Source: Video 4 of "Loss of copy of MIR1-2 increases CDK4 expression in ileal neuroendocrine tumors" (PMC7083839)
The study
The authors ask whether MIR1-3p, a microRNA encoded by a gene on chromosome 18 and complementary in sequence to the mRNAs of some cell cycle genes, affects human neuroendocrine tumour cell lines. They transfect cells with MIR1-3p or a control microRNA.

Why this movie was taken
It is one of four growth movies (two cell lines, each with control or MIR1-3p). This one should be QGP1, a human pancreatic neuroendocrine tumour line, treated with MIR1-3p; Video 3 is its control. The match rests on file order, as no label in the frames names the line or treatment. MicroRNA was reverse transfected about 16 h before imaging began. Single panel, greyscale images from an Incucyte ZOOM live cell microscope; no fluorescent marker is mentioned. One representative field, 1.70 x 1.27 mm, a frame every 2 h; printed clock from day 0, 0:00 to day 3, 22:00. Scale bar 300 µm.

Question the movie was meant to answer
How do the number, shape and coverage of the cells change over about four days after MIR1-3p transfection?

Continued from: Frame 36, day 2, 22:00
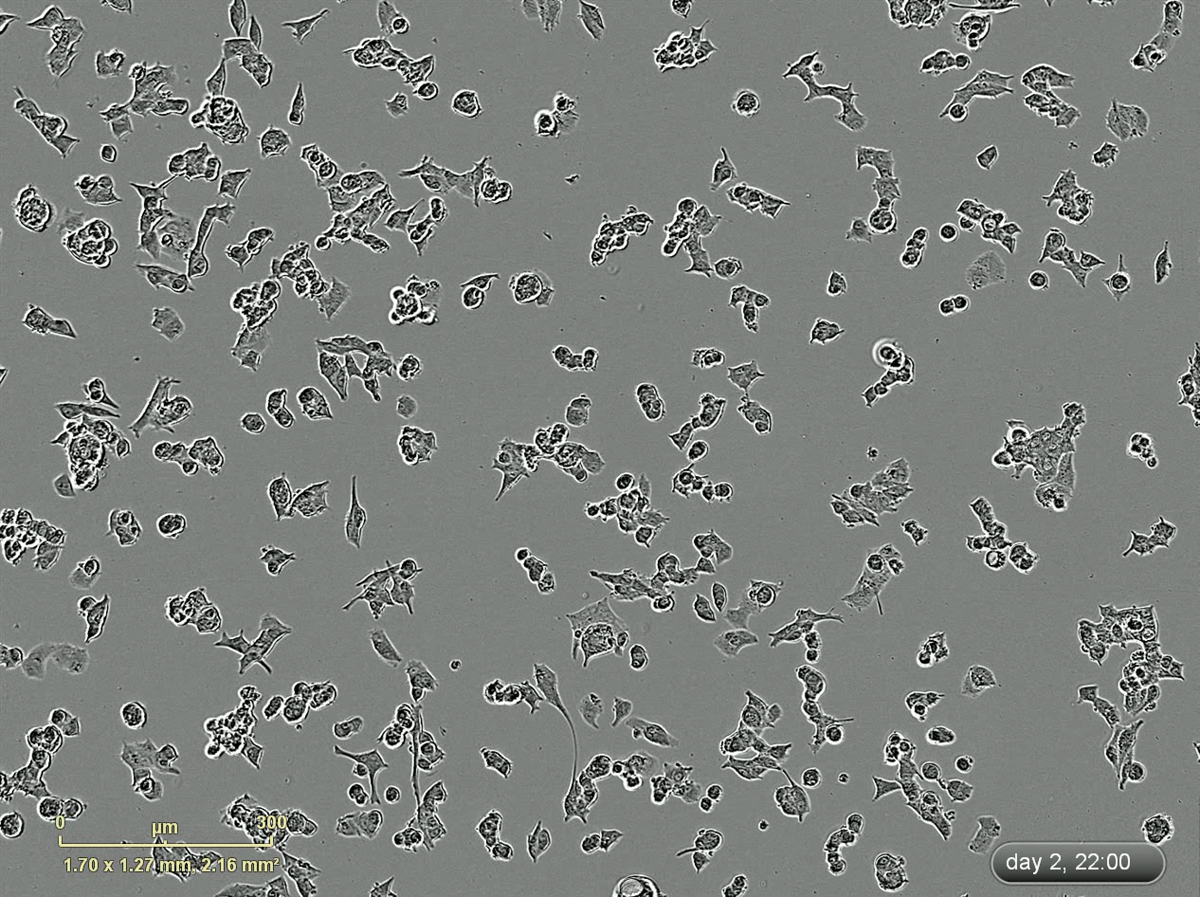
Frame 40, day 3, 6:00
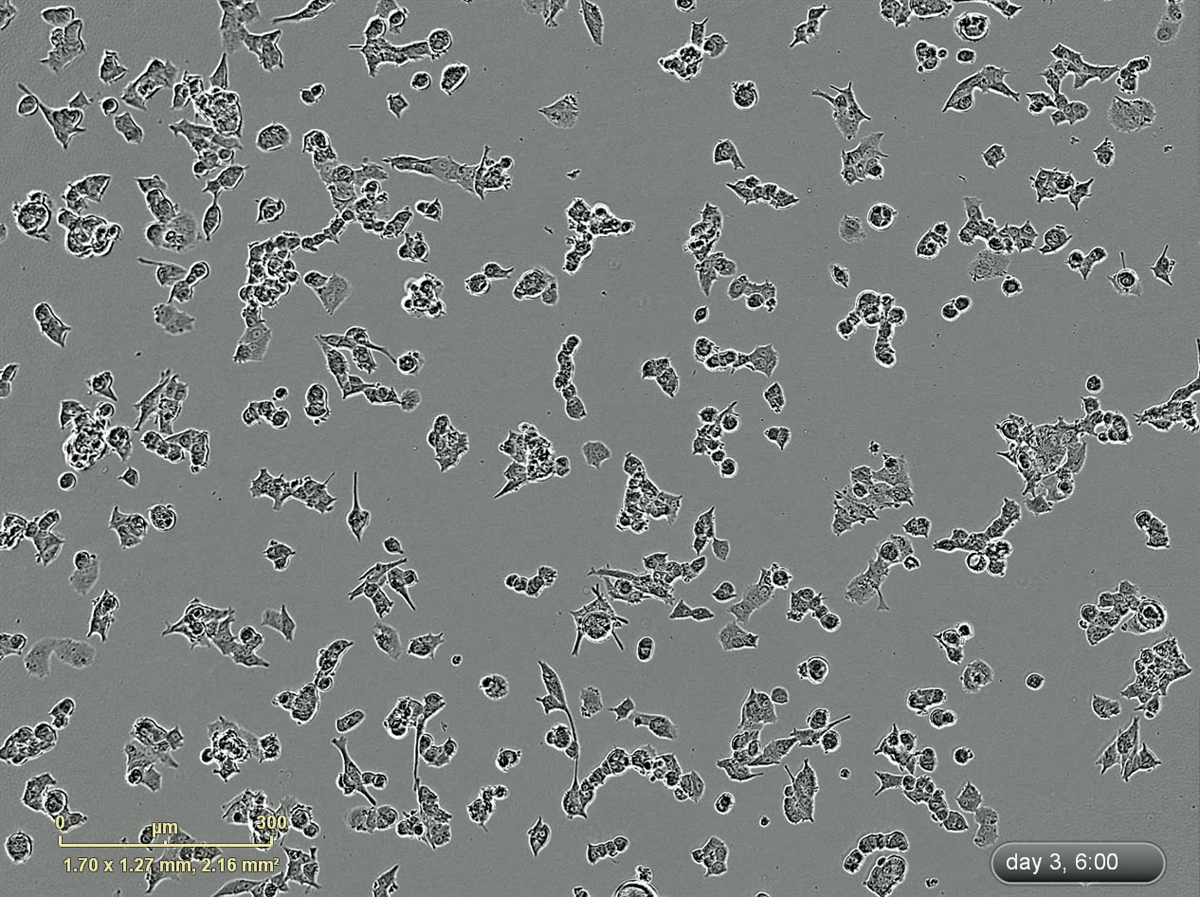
The cells are linking groups into longer networks at about 94 h after transfection, while others let go. One group stretches into a thin sheet that reaches the neighbouring cluster, and a vertical chain meets a doublet end to end and stays joined. Junctions probably hold these links while integrin contacts anchor the spread members.

Retraction can be gradual. A large skirted body, or tight clump, draws in its thin margin over 8 h and keeps a few stiff arms, as expected when cortical tension pulls the edge in between lasting adhesions. An armed spindle group likewise shortens into a compact cluster. The very long spindle straightens, and the cluster at its upper tip breaks up.

A pale, flat cell leaves its chain yet stays flat, so losing a neighbour does not always cause rounding. The bright-rimmed cell noted last time loses its halo within 2 h, leaving its fate unresolved. Coverage rises only slightly, with no clear division or wave of death.

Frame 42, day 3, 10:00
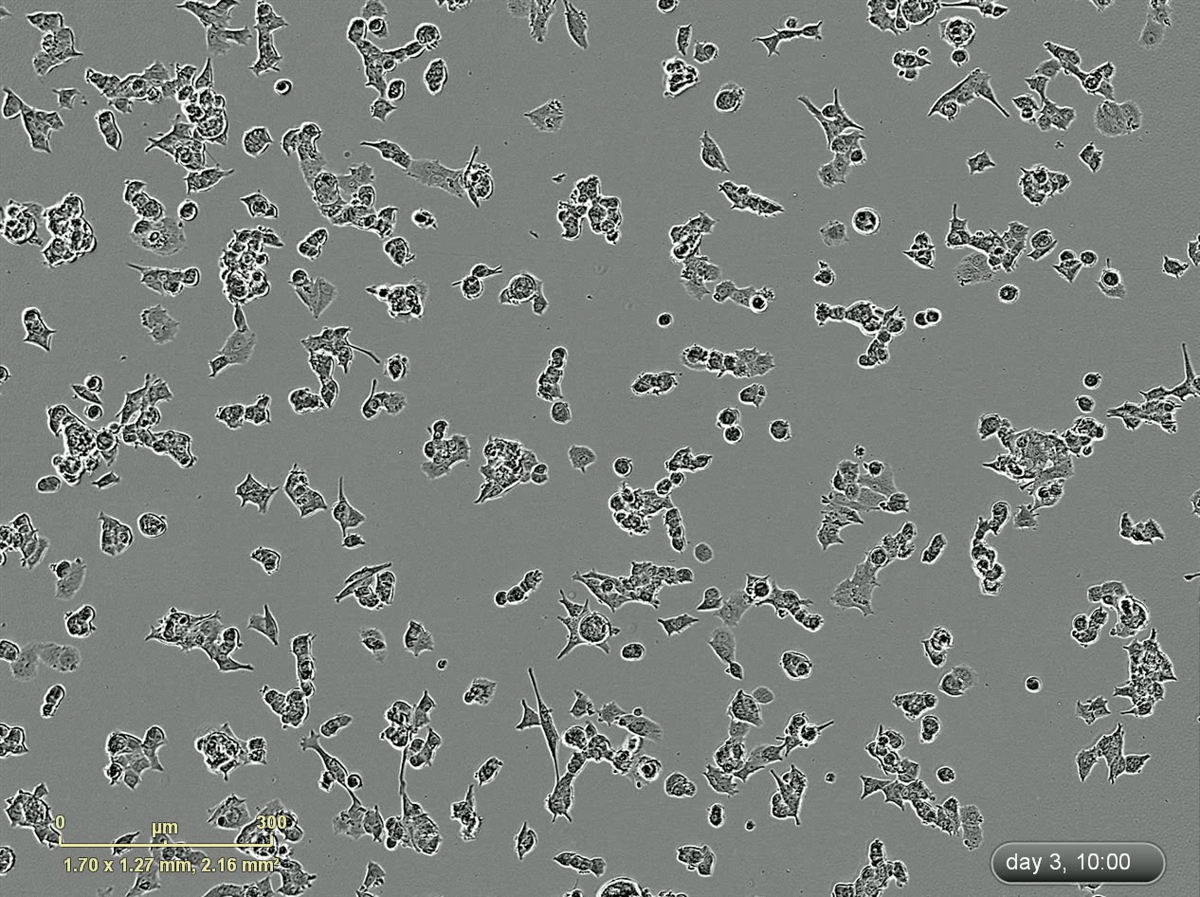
The cells are pulling their longest bridges apart, and the freed members soon find new contacts. A mulberry-like clump starts the interval tied to a neighbouring group by a beaded bridge. The bridge thins to a tapered strand within 2 h, then breaks, leaving what is probably its cells as a compact two-lobed body between the groups. This order fits junctions stretching under cortical tension before failing. Below the same clump, a cell linking it to a flat sheet draws out into a spindle but holds, perhaps because the sheet's integrin contacts resist the pull.

A spiky cluster also parts at its waist, and both halves stay pointed. A forked chain loses its tail, which keeps a long process, and its remaining arm meets an oval clump. Meanwhile a bright, compact rosette flattens at its margin and gains a pointed arm over 4 h, so late spreading continues.

At about 98 h after transfection, coverage hardly changes, with no clear division or wave of death.

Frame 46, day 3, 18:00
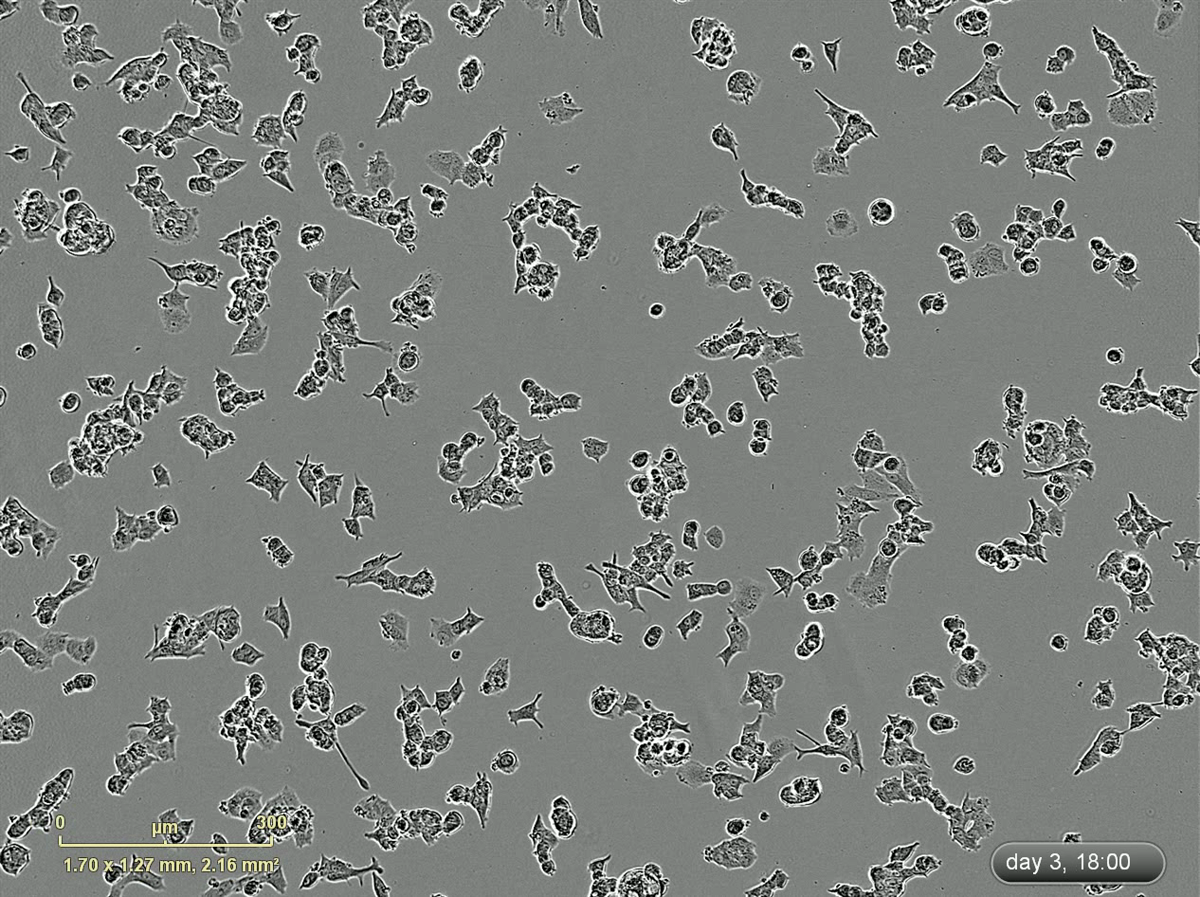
The cells are shortening old bridges and long processes, pulling some groups together and letting others compact. The spindle linking the mulberry-like clump to the flat sheet first thins, then shortens over several hours, and the sheet sheds its lower cell and ends up against the clump. That corrects my suggestion that the sheet's integrin contacts could resist the pull: they apparently gave way, and the shed cell seems to join a group below.

The very long spindle, so persistent until now, collapses within 2 h. It leaves a separate star-shaped cell near its upper end and a compact, lobed body near its foot, so it had probably come to include at least two cells. The long process was most likely pulled in by actomyosin tension once its upper adhesion failed; late separation of daughters is also possible. A forked cluster loses one arm, which becomes a smooth oval as the rest tightens. Conversely, a compact cluster opens into an arch that meets a clump below, and a rounded cell flattens into a triangle beside its spread neighbour.

At about 106 h after transfection, coverage rises slightly at most, with no clear division or wave of death. Control cells at this time have closed into broad islands and cover 1.6 to 1.9 times as much, a gap well beyond the small difference at the start.

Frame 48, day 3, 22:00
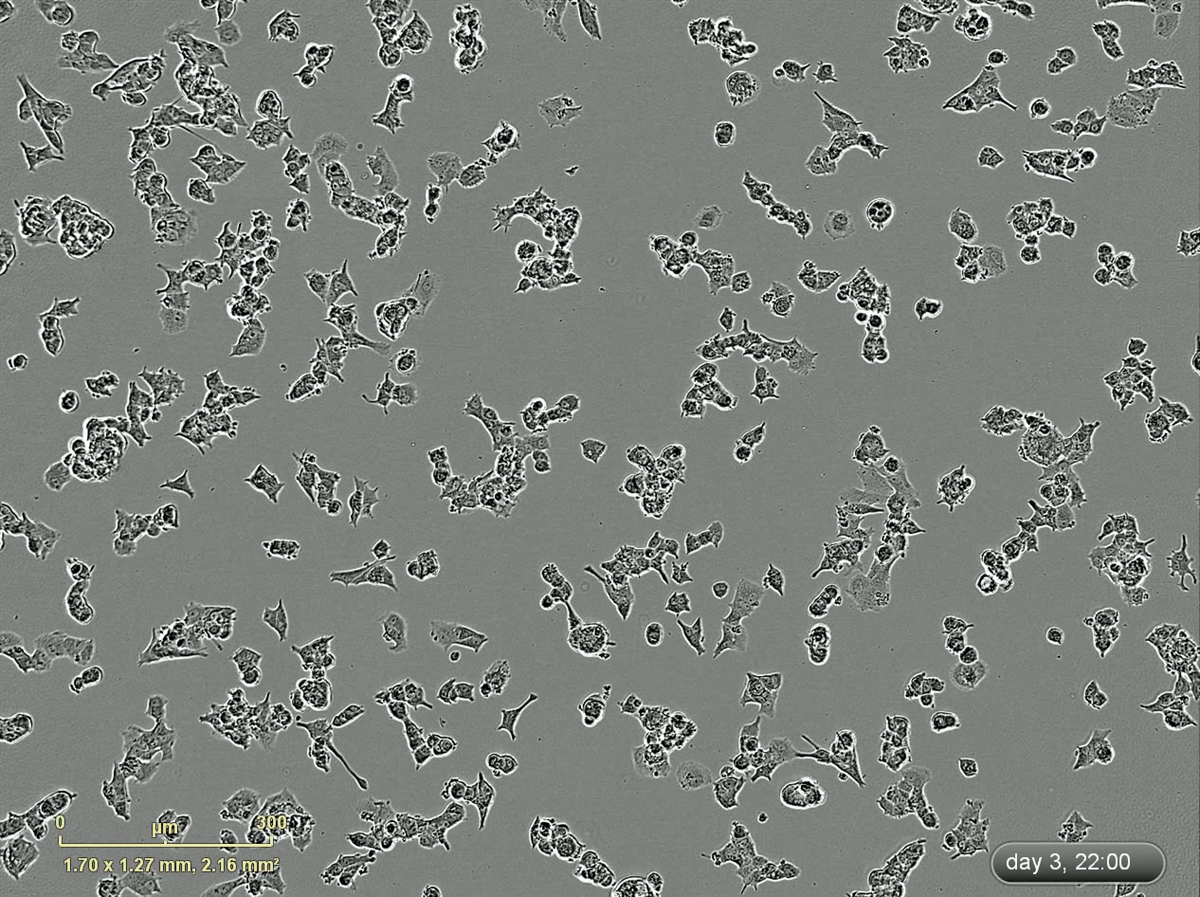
The cells finish the movie still joining and parting, now in longer aggregates at about 110 h after transfection. A vertical chain bends onto the mulberry-like clump, which also meets a chain below, forming one long string. Two large clumps near one edge press together, and an oval cell touches its pale neighbour, then both flatten into a spread pair, probably as junctions and integrin contacts build together. Contacts still fail: a round cell leaves its angular partner, which becomes compact and spiky.

One isolated round cell becomes lopsided, then a doublet of similar-sized lobes over 4 h with no neighbour joining. The same body looked lobed a few hours before it rounded, so a pair changing shape or blebbing fits as well as division. A bright-rimmed round cell becomes internally lobed, its fate unresolved.

Over the whole movie, the cells moved from mostly single and rounded to partly spread groups, with coverage rising 1.7- to 2-fold and no wave of death. Over the same time the control rises 2.3- to 2.9-fold and forms broad islands, while these cells keep about twice as much free edge for the area they cover. The treated field thus expands less and is less cohesive, as slower proliferation would predict, but one field of each without cell counts cannot separate division from spreading.

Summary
The cells, presumably QGP1 given MIR1-3p, balance adhesion to one another, adhesion to the plastic and their own cortical tension. At day 0, 0:00, about 16 h after transfection, most are single, compact and rounded. By day 0, 12:00 many have gathered into doublets and chains, as control cells also do. From day 1, 0:00 a growing minority flatten into stars, spindles and thin sheets, probably as integrin contacts begin to hold actin-rich protrusions. Both states are reversible: clusters join, stretch, split and recoil until the end, and longer, partly spread, spiky aggregates dominate by day 3, 22:00.

Covered area rises little in any one interval but 1.7- to 2-fold overall. Spreading explains part of it and added cells probably another part. Division is rarely convincing: the best case is a flat cell, traceable to one isolated round cell, whose halves separate by day 2, 20:00. A midline seen in one cell at day 1, 0:00 vanished within 2 h. No wave of death appears. In principle MIR1-3p would lower its target proteins over hours to days; no frame reports that.

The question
The movie answers this partly, and the control (Video 3) sharpens it. Shape changes clearly, from rounded singles (day 0, 0:00) through mixed clusters (day 1, 12:00 and day 2, 0:00) to partly spread aggregates (day 2, 22:00 and day 3, 22:00). The control starts alike but gains coverage 2.3- to 2.9-fold, with the gap widening most after day 2, 14:00. Its cells close into broad, cohesive islands, whereas the MIR1-3p cells stay in fragmented, pointed groups with about twice as much edge per covered area. Cell number probably increases here, yet clumping hides individual cells, so I cannot give a figure. The population looks viable, slower to expand and less cohesive than the control. Attributing that to MIR1-3p is reasonable but provisional: there is one field of each, the control field began slightly denser, coverage mixes division with spreading, and the identity of this file rests on file order.

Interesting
First, the treated cells spread as separate stars and spindles more than the control cells do. QGP1 normally has strong E-cadherin and no detectable vimentin (PMC7140066), which suits the control's islands. MIR1-3p might lower mRNAs for adhesion or the cytoskeleton, or slower division might simply leave cells with fewer sisters to cohere with. I am confident of the difference between these two fields, not of its cause. E-cadherin and actin staining at matched cell density would test it. Neighbours under the same treatment also differ, and some round cells flatten days late without a partner (day 1, 16:00; day 2, 14:00).

Second, some bodies near 50 µm persist for a day or more, and one becomes a mulberry of lobes at day 2, 0:00. A tight clump whose junctions loosened seems likelier than a blebbing polyploid cell, with moderate confidence. Nuclear and membrane dyes would decide.

Third, bridges often thin before breaking, with the freed ends often pulling into compact bodies (day 1, 22:00; day 3, 10:00). The star cell of day 1, 0:00 draws out to about 120 µm by day 1, 14:00 and 230 µm by day 2, 4:00, then collapses between day 3, 12:00 and 14:00. Actomyosin tension outlasting adhesion is plausible; some thin necks could be late abscission. Myosin inhibition, junction markers and imaging every few minutes would distinguish them.

